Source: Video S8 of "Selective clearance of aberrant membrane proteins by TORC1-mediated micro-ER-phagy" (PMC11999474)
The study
The authors let an aberrant ER membrane protein build up in budding yeast mutants, apply stresses such as the TORC1 inhibitor rapamycin, and test what happens to the protein and which genes matter.

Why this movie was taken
It is one of a set of live 3D confocal movies comparing strains with and without rapamycin. If it is Video S8, the cell is doa10Δ vps27Δ (lacking an ER ubiquitin ligase and an ESCRT subunit), about 30 min after adding 200 nM rapamycin. Magenta is FM4-64, marking the membrane of the vacuole (yeast lysosome). Green, where displayed, is the test protein Deg1-Vma12-GFP; such views may alternate with and without green, and the two supplied frames show magenta only. Single panel. Stated acquisition is every 5 s, 0.5 µm sections; no clock is printed, and playback frames may not equal time points. Scale bar 2 µm.

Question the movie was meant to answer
How does the vacuolar membrane behave over time in this cell, and where is any green signal relative to it?

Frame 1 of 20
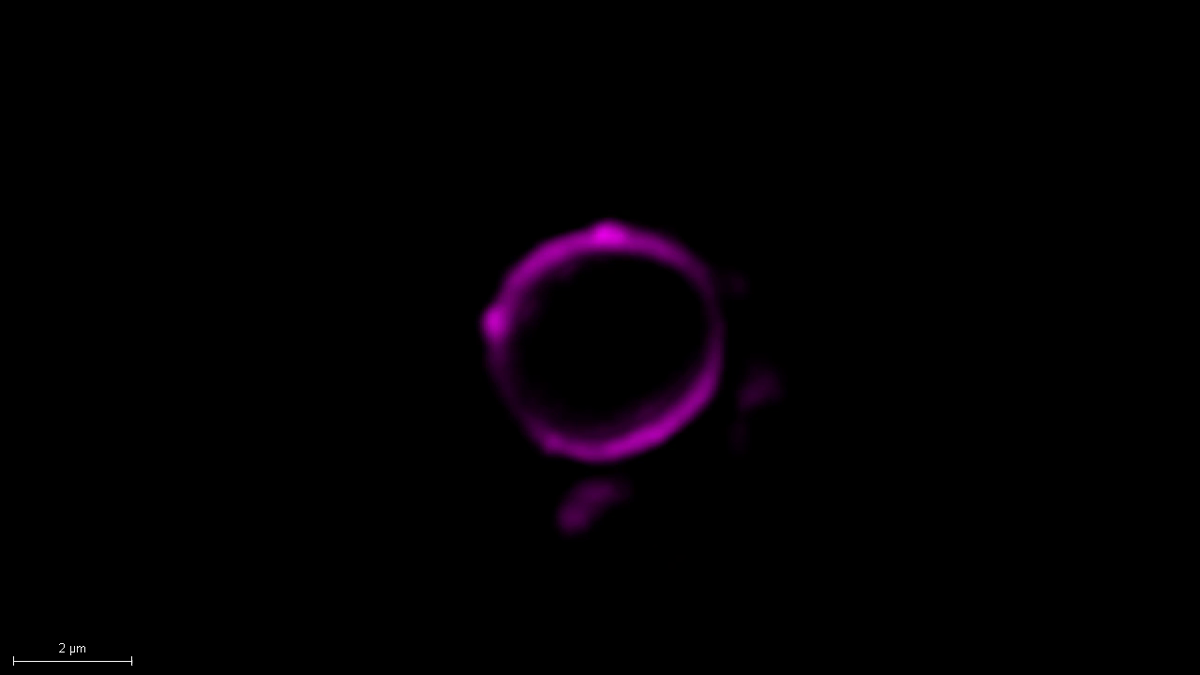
The vacuole, yeast's lysosome, fills much of this view as a single sphere about 4 µm across, and FM4-64 marks the membrane that bounds its acidic, protease-filled lumen. The vacuole normally receives cargo by fusing with endosomes and autophagosomes, or by folding its own membrane inward (microautophagy). Rapamycin blocks TORC1, mimicking starvation, and in other work this promotes both forms of autophagy.

If this is the doa10Δ vps27Δ cell, Deg1-Vma12-GFP has lost the ER ligase that normally marks Deg1-bearing proteins for the proteasome. The cell also lacks the ESCRT-0 subunit that starts cargo sorting on endosomes and that, in other work, is needed for rapamycin-induced microautophagy of vacuolar membrane proteins (PMC6744375, PMC7542719). The experiment then asks whether the vacuole can still engulf the ER protein.

At this moment the membrane forms a closed, nearly round ring with no clear invagination or internal vesicle. Faint shading already lines the luminal side of two opposite stretches of wall. A tilted view of the same cell at this time shows it continuing into the curved vacuole wall at another depth, so it is probably wall rather than a fold. Two bright foci and a weaker bump sit on the rim. They are probably docked endosomes, perhaps the enlarged class E compartments typical of vps27 mutants, though membrane folds could look the same. Fainter bodies just outside may be endosomes too, or parts of other vacuoles. GFP is not displayed, so the test protein cannot be placed yet.

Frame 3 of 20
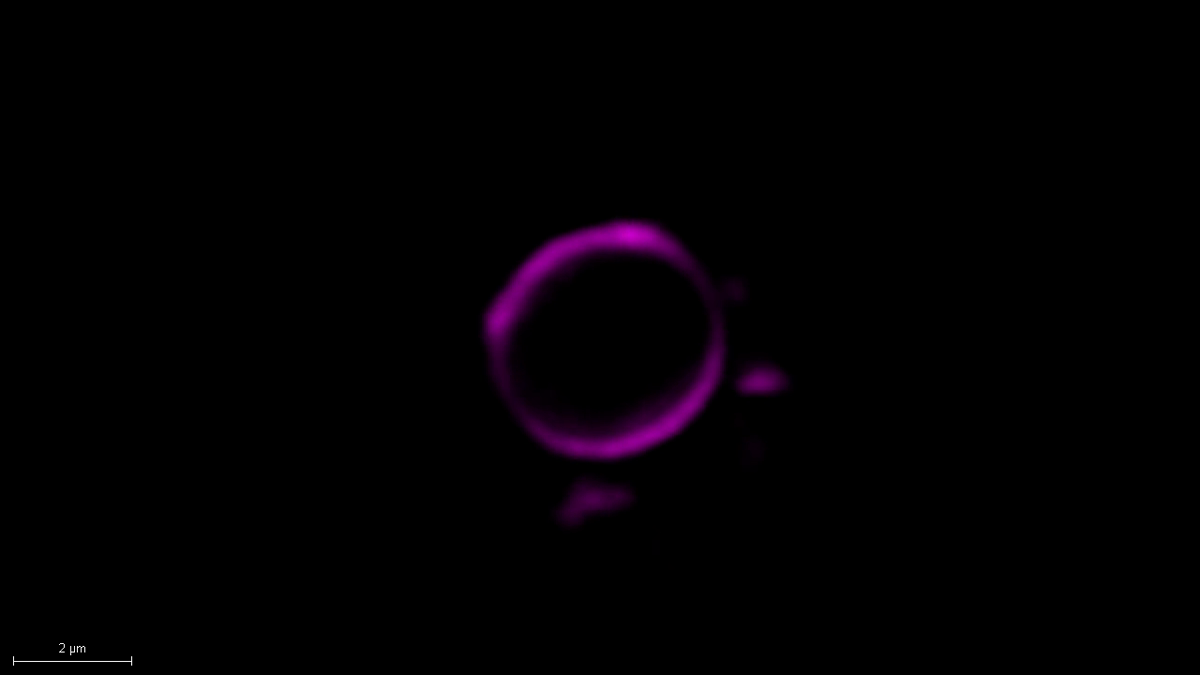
The vacuole holds its shape while the membrane bodies on and around it keep moving. Its FM4-64-marked boundary remains a closed sphere of about the same diameter. The faint luminal shading again continues into the curved wall when the same cell is seen tilted, and no vesicle lies in the lumen, so there is no sign of microautophagy in this view.

The brightest focus slides about 0.4 µm along the rim over two successive steps, about 10 s, while staying attached. That fits a docked endosome or a mobile membrane fold better than a fixed contact. The second focus stays in place but weakens and blends into the rim, and the small bump is no longer visible. Fusion with the vacuole could spread their membrane and dye in this way, but drifting out of the imaged slab of sections would look the same.

Outside the vacuole, one body becomes compact and brighter and another changes outline, yet neither joins the rim. Such quick reshaping suggests small, flexible endosomal compartments. GFP is still not displayed.

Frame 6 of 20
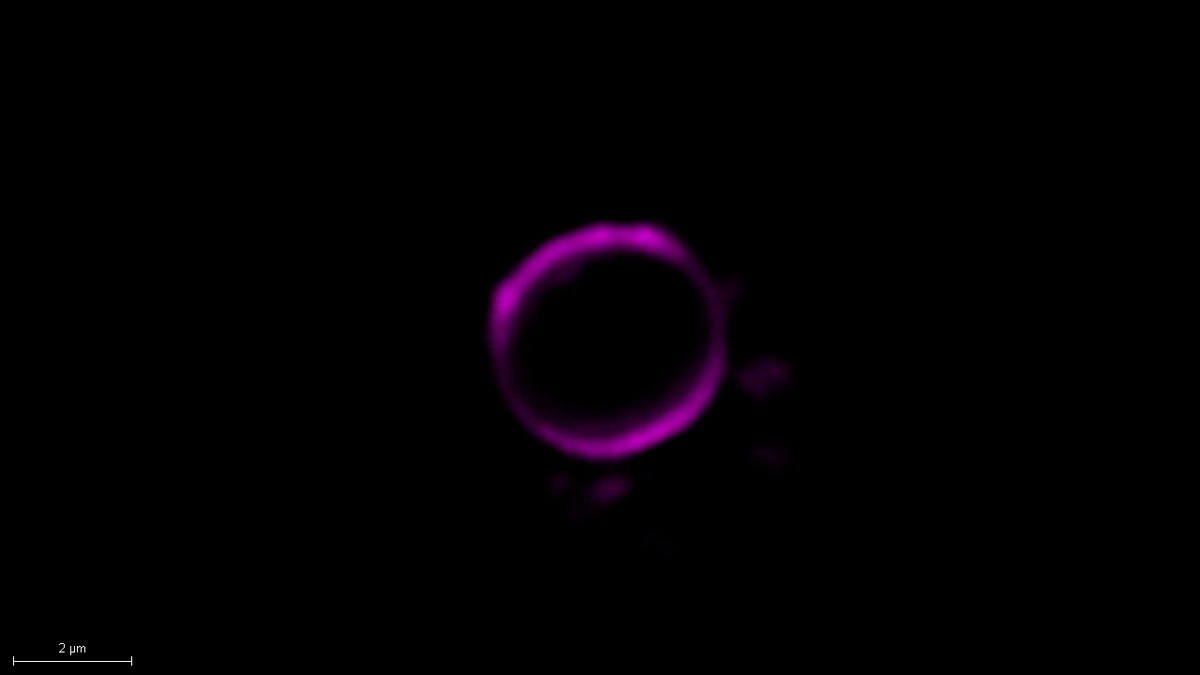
The vacuole stays a single closed sphere of unchanged diameter, so its surface area and volume are roughly stable, while FM4-64-rich membrane keeps rearranging along its boundary. The focus on one flank brightens and shifts about 0.4 µm in a single step, then largely holds position. The neighbouring bright patch resolves into two peaks about 0.8 µm apart in the latest frame. It may have divided, or a second endosome or fold may have moved into the imaged slab. With bright foci persisting or returning on the rim, my earlier suggestion of fusion gains no support.

The shading on the luminal side of the membrane between these foci strengthens over three frames, but the opposite wall carries shading as strong or stronger. Curved wall at another depth explains both better than a local inward fold, and no vesicle has been released.

Outside, one body shifts toward the rim and now appears as a compact piece with a fainter fragment. A weak one stays in contact with the membrane through all three frames, probably as a docked endosome. GFP is still not displayed.

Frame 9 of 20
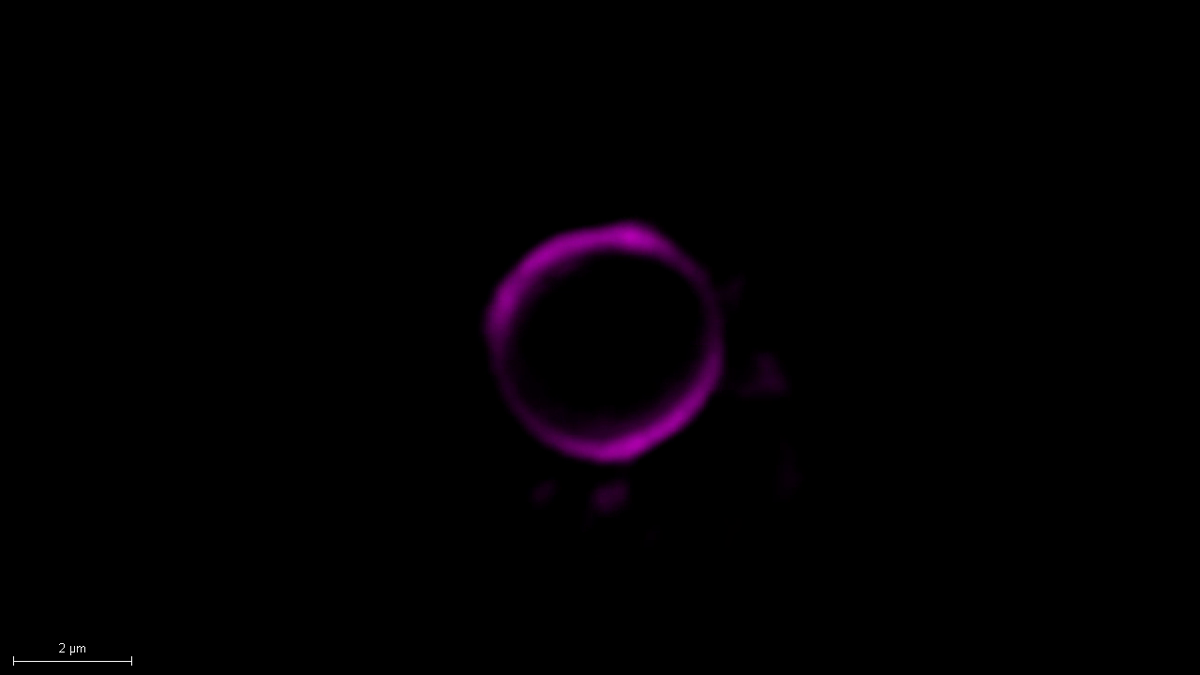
The vacuole takes up no visible membrane over this interval, while FM4-64-rich material on its surface keeps redistributing. Its diameter stays near 4 µm and its lumen stays free of vesicles. The luminal shading weakens without deepening or pinching off and remains on the opposite wall too, so nothing here supports microautophagy.

The flank focus moves about 0.2 µm along the membrane, stays bright, then dims and flattens in the last step. The whole rim dims by about a tenth in that step and the focus by about a quarter, so part of the loss is local. An endosome could have fused and spread its membrane, or simply left the imaged slab; no cargo transfer is visible. The two neighbouring peaks blend, then a single, slightly protruding focus appears, so they were probably mobile membrane domains or attached bodies rather than a lasting division.

The weak body at the rim loosens its contact, then nearly rejoins at the same place in the last frame, which suggests a tether that gives and re-forms. Other outside bodies reshape, one briefly showing a tail-like extension, as flexible endosomes might. GFP is still not displayed.

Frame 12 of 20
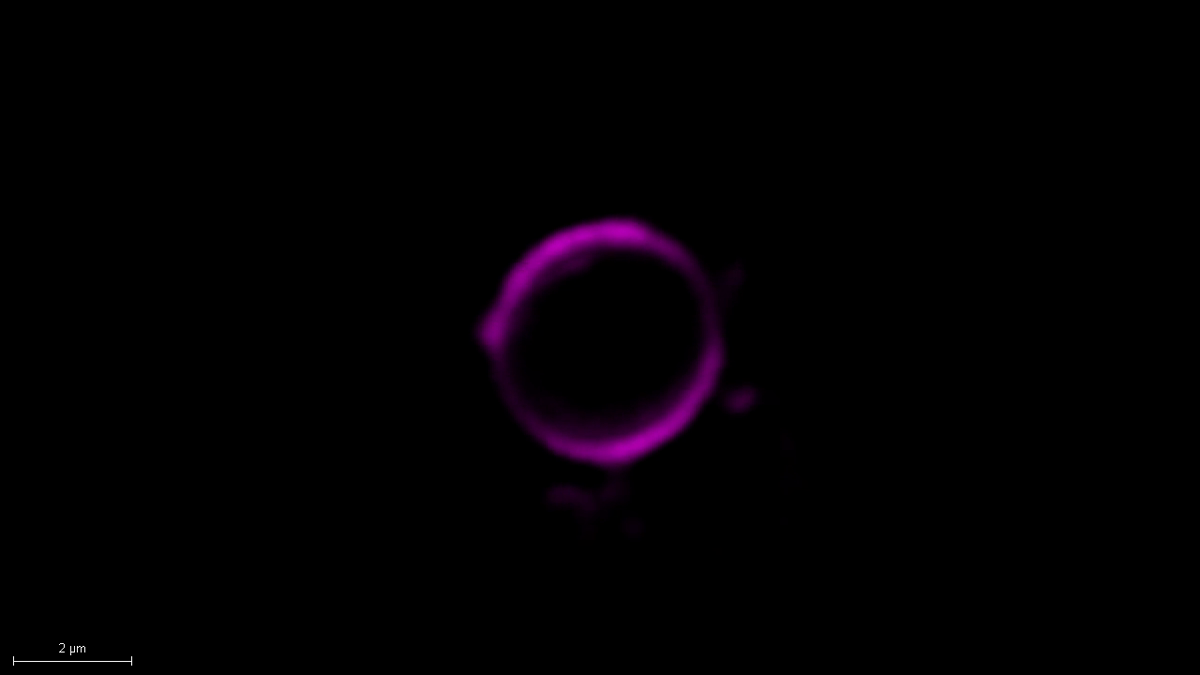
The vacuole remains one sphere of about 4 µm while its surface and the neighbouring membrane bodies remodel and make new contacts. On the flank, the focus that had dimmed gives way to a bulge, then to two small bumps about 0.6 µm apart, then to a single protruding knob. Its return argues against the fusion I raised earlier. Docked endosomes shifting along the rim, or a small outward fold moving through the imaged slab, fit better.

The luminal shading between the rim foci strengthens again, at first as a small elongated spot just inside the membrane, and persists for three frames. Its strength now exceeds that of the opposite wall, so a shallow inward fold is possible. It neither deepens nor detaches, however, and curved wall at another depth remains the simpler reading.

Outside, a compact body becomes a faint strand that joins the rim and branches beside an arc-shaped piece, probably a tubular endosome in contact. The weak body on the other side is again continuous with the membrane from the start of the interval, at its earlier site. Another becomes compact and lies about 0.2 µm from the rim, still separate. No cargo delivery is visible, and GFP is not displayed.

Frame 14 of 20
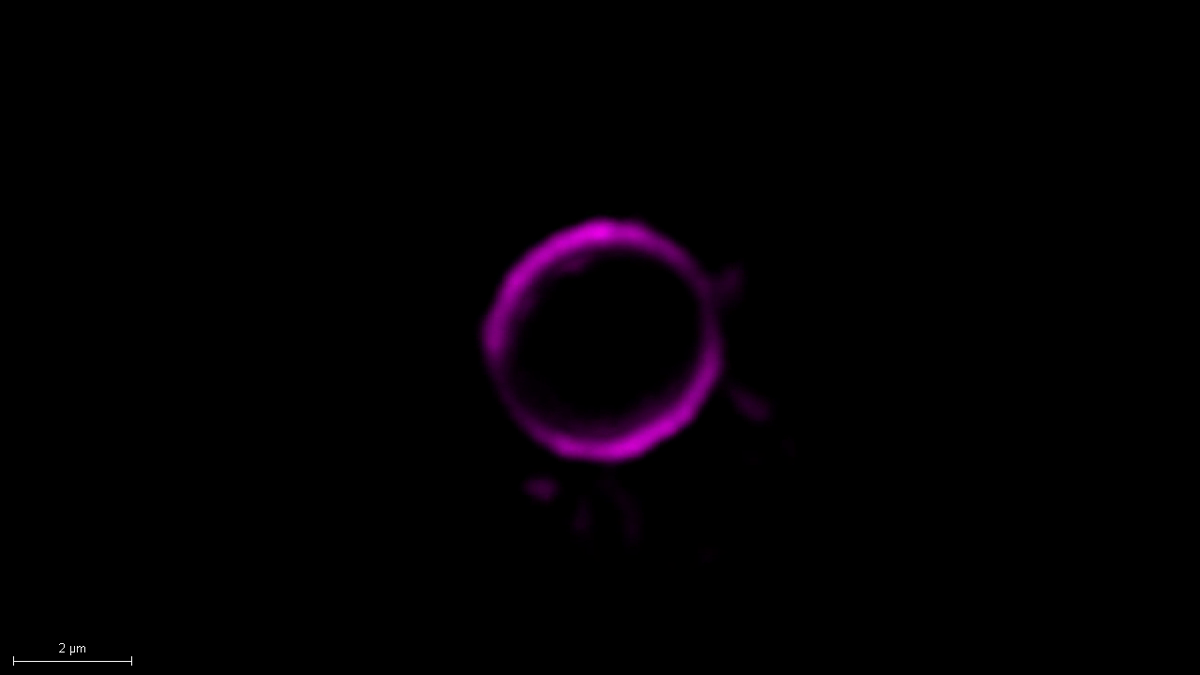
The vacuole keeps its size, near 4 µm across, while its rim relaxes on one flank and surrounding membrane bodies stay tethered to it without visibly being absorbed. The flank knob flattens over two steps until nearly flush with the boundary. A small outward fold settling back would do this, as would a docked body sliding out of the imaged slab, so flattening alone does not show fusion.

The luminal shading has kept its strength for about five frames, some 20 s, in the same place. That makes a stable membrane feature more plausible than flicker, but it still neither deepens nor releases a vesicle. In related live imaging, single engulfment events were about 0.8 µm and took roughly 7–13 s (PMC12365329), so a shallow patch that simply persists does not behave like one.

Outside, the arc-shaped piece rounds up into a compact body and separates from the neighbouring strand, which lengthens into a thin curve running outward from the rim, its inner end still faintly at the membrane. Another body stretches to about 0.8 µm, its tapered end toward the rim, and the weak body at its long-held site brightens against the membrane. These are probably tubular endosomes being reshaped while in contact with the vacuole. GFP is still not displayed.

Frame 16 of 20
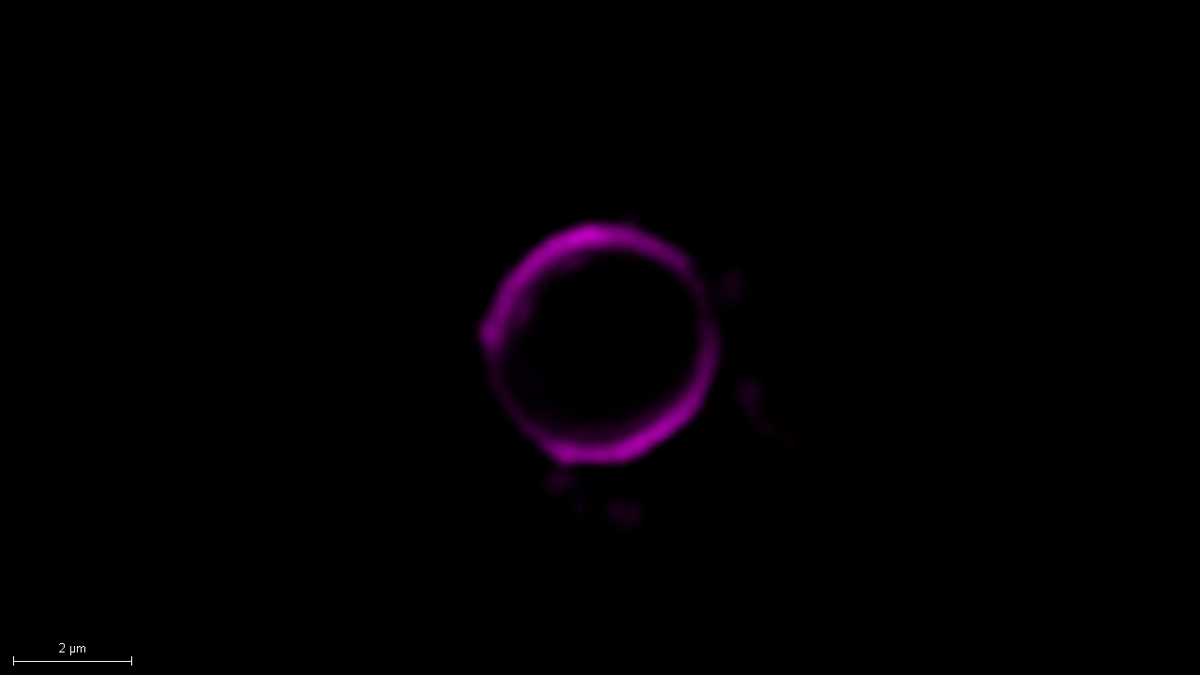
The vacuole keeps its volume but its boundary becomes less evenly curved. On the flank, the knob that had flattened returns as a pointed corner in one step and persists, so the flattening was reversible and was not lasting absorption. A second corner forms at the opposite end of a dimmer, thinner stretch of membrane, beside a segment that is now nearly straight. Attached endosomes could pull such corners. Alternatively, they may mark the edges of distinct membrane domains, which nutrient limitation induces in other work, or pressure from a neighbouring organelle.

Inside, the long-lived luminal patch fades and thins, while faint shading appears along the flank membrane. Neither becomes a vesicle, so engulfment remains unsupported.

Outside, the strand that had reached the rim lets go. The compact body disappears, then a faint one abuts the second corner, perhaps the same endosome docking or another entering the imaged slab. Because the corner is already there one frame before this body, its pull alone may not have made it. Another body trails a thin curved tail away from the vacuole. The weak one that had held the rim for about six frames separates, so that contact was reversible too. GFP is still not displayed.

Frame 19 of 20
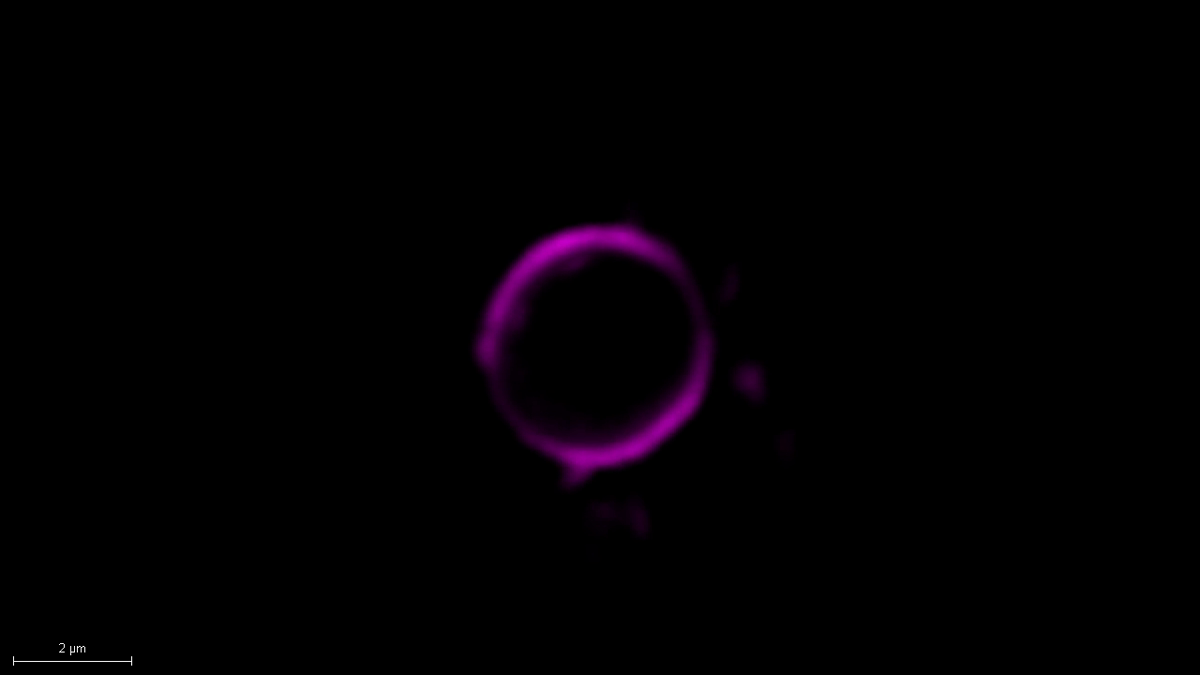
The vacuole regains a rounder outline, then forms a new connection-like projection where an endosome had been abutting it. The corner beside the straight segment smooths out within two steps, so it was a short-lived deformation and my suggestion of a stable domain edge there weakens. The flank corner also broadens and slides about 0.2 µm along the rim.

At the smoothing corner, the faint body first becomes more compact while still touching the membrane, then gives way to a thin curved strand leading to a neighbouring body. In the last step a pointed projection about 0.4 µm long appears, brighter than that body had been and continuous with the FM4-64-marked rim, while two faint pieces remain farther out. This is probably a tubular endosome docking, perhaps beginning to fuse, but the vacuole pushing out a tubule would look similar at this resolution. A second, much fainter nub also stands on the far side of the rim.

Another body condenses and brightens as its tail is lost. The luminal patches persist without releasing a vesicle, so engulfment is still unsupported. GFP is still not displayed.

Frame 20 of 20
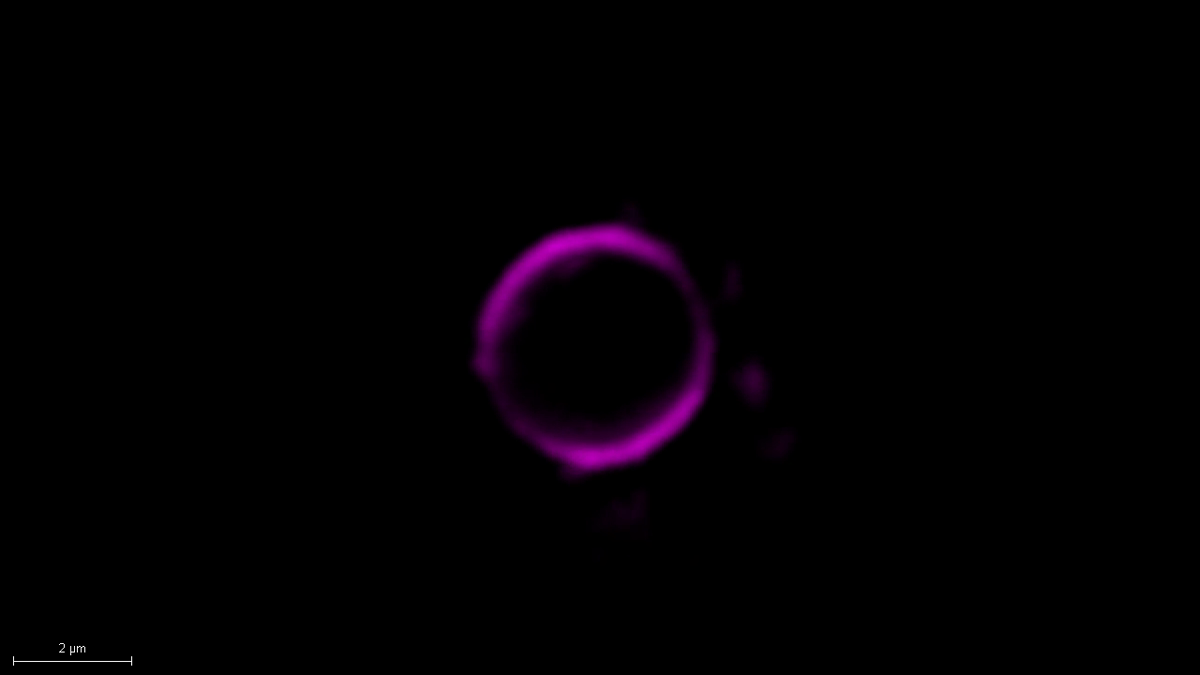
The vacuole draws its new projection back toward the rim within one step, and it ends the movie as the same closed sphere of about 4 µm. The projection shrinks from about 0.4 to 0.2 µm and dims, while the membrane at its base brightens only as much as the rest of the rim, so no local spread of dye is detected. A docked endosome merging into the vacuole remains possible, but so does a retracting tubule or a body tilting out of the imaged slab. Because earlier foci flattened and then returned, one step cannot establish fusion. On the far side of the rim, the faint nub lengthens to about 0.3 µm as this projection shortens, so small outward extensions or attached tubules form at more than one site.

The flank focus slides another 0.25 µm or so along the rim and sharpens into a point, so it behaves as a mobile attached body or fold. The two faint pieces beyond the projection blend into one weak patch, and the other outside bodies stay separate.

Shading inside the membrane persists without forming a vesicle. Across the movie, the vacuolar surface is dynamic, but no engulfment is visible in this view. GFP was never displayed in the frames, so the location of Deg1-Vma12-GFP remains unanswered.

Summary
The yeast vacuole receives cargo by fusing with endosomes or autophagosomes, or by folding its own membrane inward. In other work, rapamycin promotes autophagy by inhibiting TORC1. Here, the vacuole stayed a single sphere about 4 µm across through all 20 frames, about 95 s (a companion rotating view of the same cell labels the first three frames 0, 5 and 10 s). It neither fragmented nor visibly gained or lost much membrane: its outline area varied by only about 2%.

Its FM4-64-marked surface was nevertheless mobile. A flank focus shifted, flattened around frames 13–14, returned as a corner by frame 16 and slid further by frame 20. The rim straightened between corners at frame 16, then rounded. A projection appeared at frame 19 where a body had abutted the rim, and shrank at frame 20, while a fainter nub lengthened on the far side. Nearby bodies, probably endosomes, alternated between compact and tubular shapes and touched the rim for up to about 25 s before letting go. Faint luminal shading varied, but no vesicle was released. Movement through the imaged slab limits these readings, and fusion could not be established.

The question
The movie answers the question partly. It shows the membrane's behaviour fairly clearly: a closed boundary of stable size (frames 1, 6, 12, 16 and 20), with mobile foci, temporary corners (frame 16) and short-lived projections (frames 19–20). No invagination deepens or pinches off. The luminal shading is present from frame 1, on two opposite walls, and in tilted views of frames 1–3 it continues into the curved vacuole wall, so it is probably not a fold. In related live imaging of *doa10Δ atg1Δ* cells, engulfment events were about 0.8 µm and lasted roughly 7–13 s, and 0.5 µm sections every 5 s could miss some (PMC12365329). Small or brief folds therefore cannot be excluded.

The location of Deg1-Vma12-GFP is not answered, because GFP is absent from every frame supplied. Without a confirmed strain, an untreated comparison or a view before treatment, none of this behaviour can be attributed to rapamycin or to the mutations. If Vps27 is missing, the lack of invagination fits work in which ESCRT is needed for rapamycin-induced microautophagy (PMC7542719), although stress-induced uptake of ER whorls did not require it (PMC4163648). One cell cannot decide between these.

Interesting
1. The vacuolar membrane keeps two bright arcs separated by dimmer stretches on opposite sides. Another vacuole in a neighbouring movie of the same set shows the arcs in almost exactly the same orientation. The pattern is therefore probably optical, for example polarised excitation of oriented FM4-64, rather than lipid domains or organelle contacts. Confidence is moderate, from two vacuoles. Rotating the polarisation would test it.

2. Luminal shading beneath the arc between the rim foci is strongest in frames 10–14, when it briefly forms a small spot (frame 10). Most of it is probably curved wall at another depth, but a stable shallow fold on top of that is not ruled out. The same kind of view can show inward bumps, because the neighbouring movie has discrete ones. Finer z-sections, a lumenal dye and electron tomography would test it.

3. Neighbouring bodies hold the rim repeatedly without clear absorption: one at the same site in frames 4–6 and again in frames 10–15, and a strand that joins the rim by frame 11 and has let go by frame 15. This could reflect tethering with slow fusion, or simply crowding or overlap in depth. Confidence is moderate for the contacts and low for tethering. Faster imaging with endosome markers, alongside fusion mutants and *VPS27* cells, would test this.

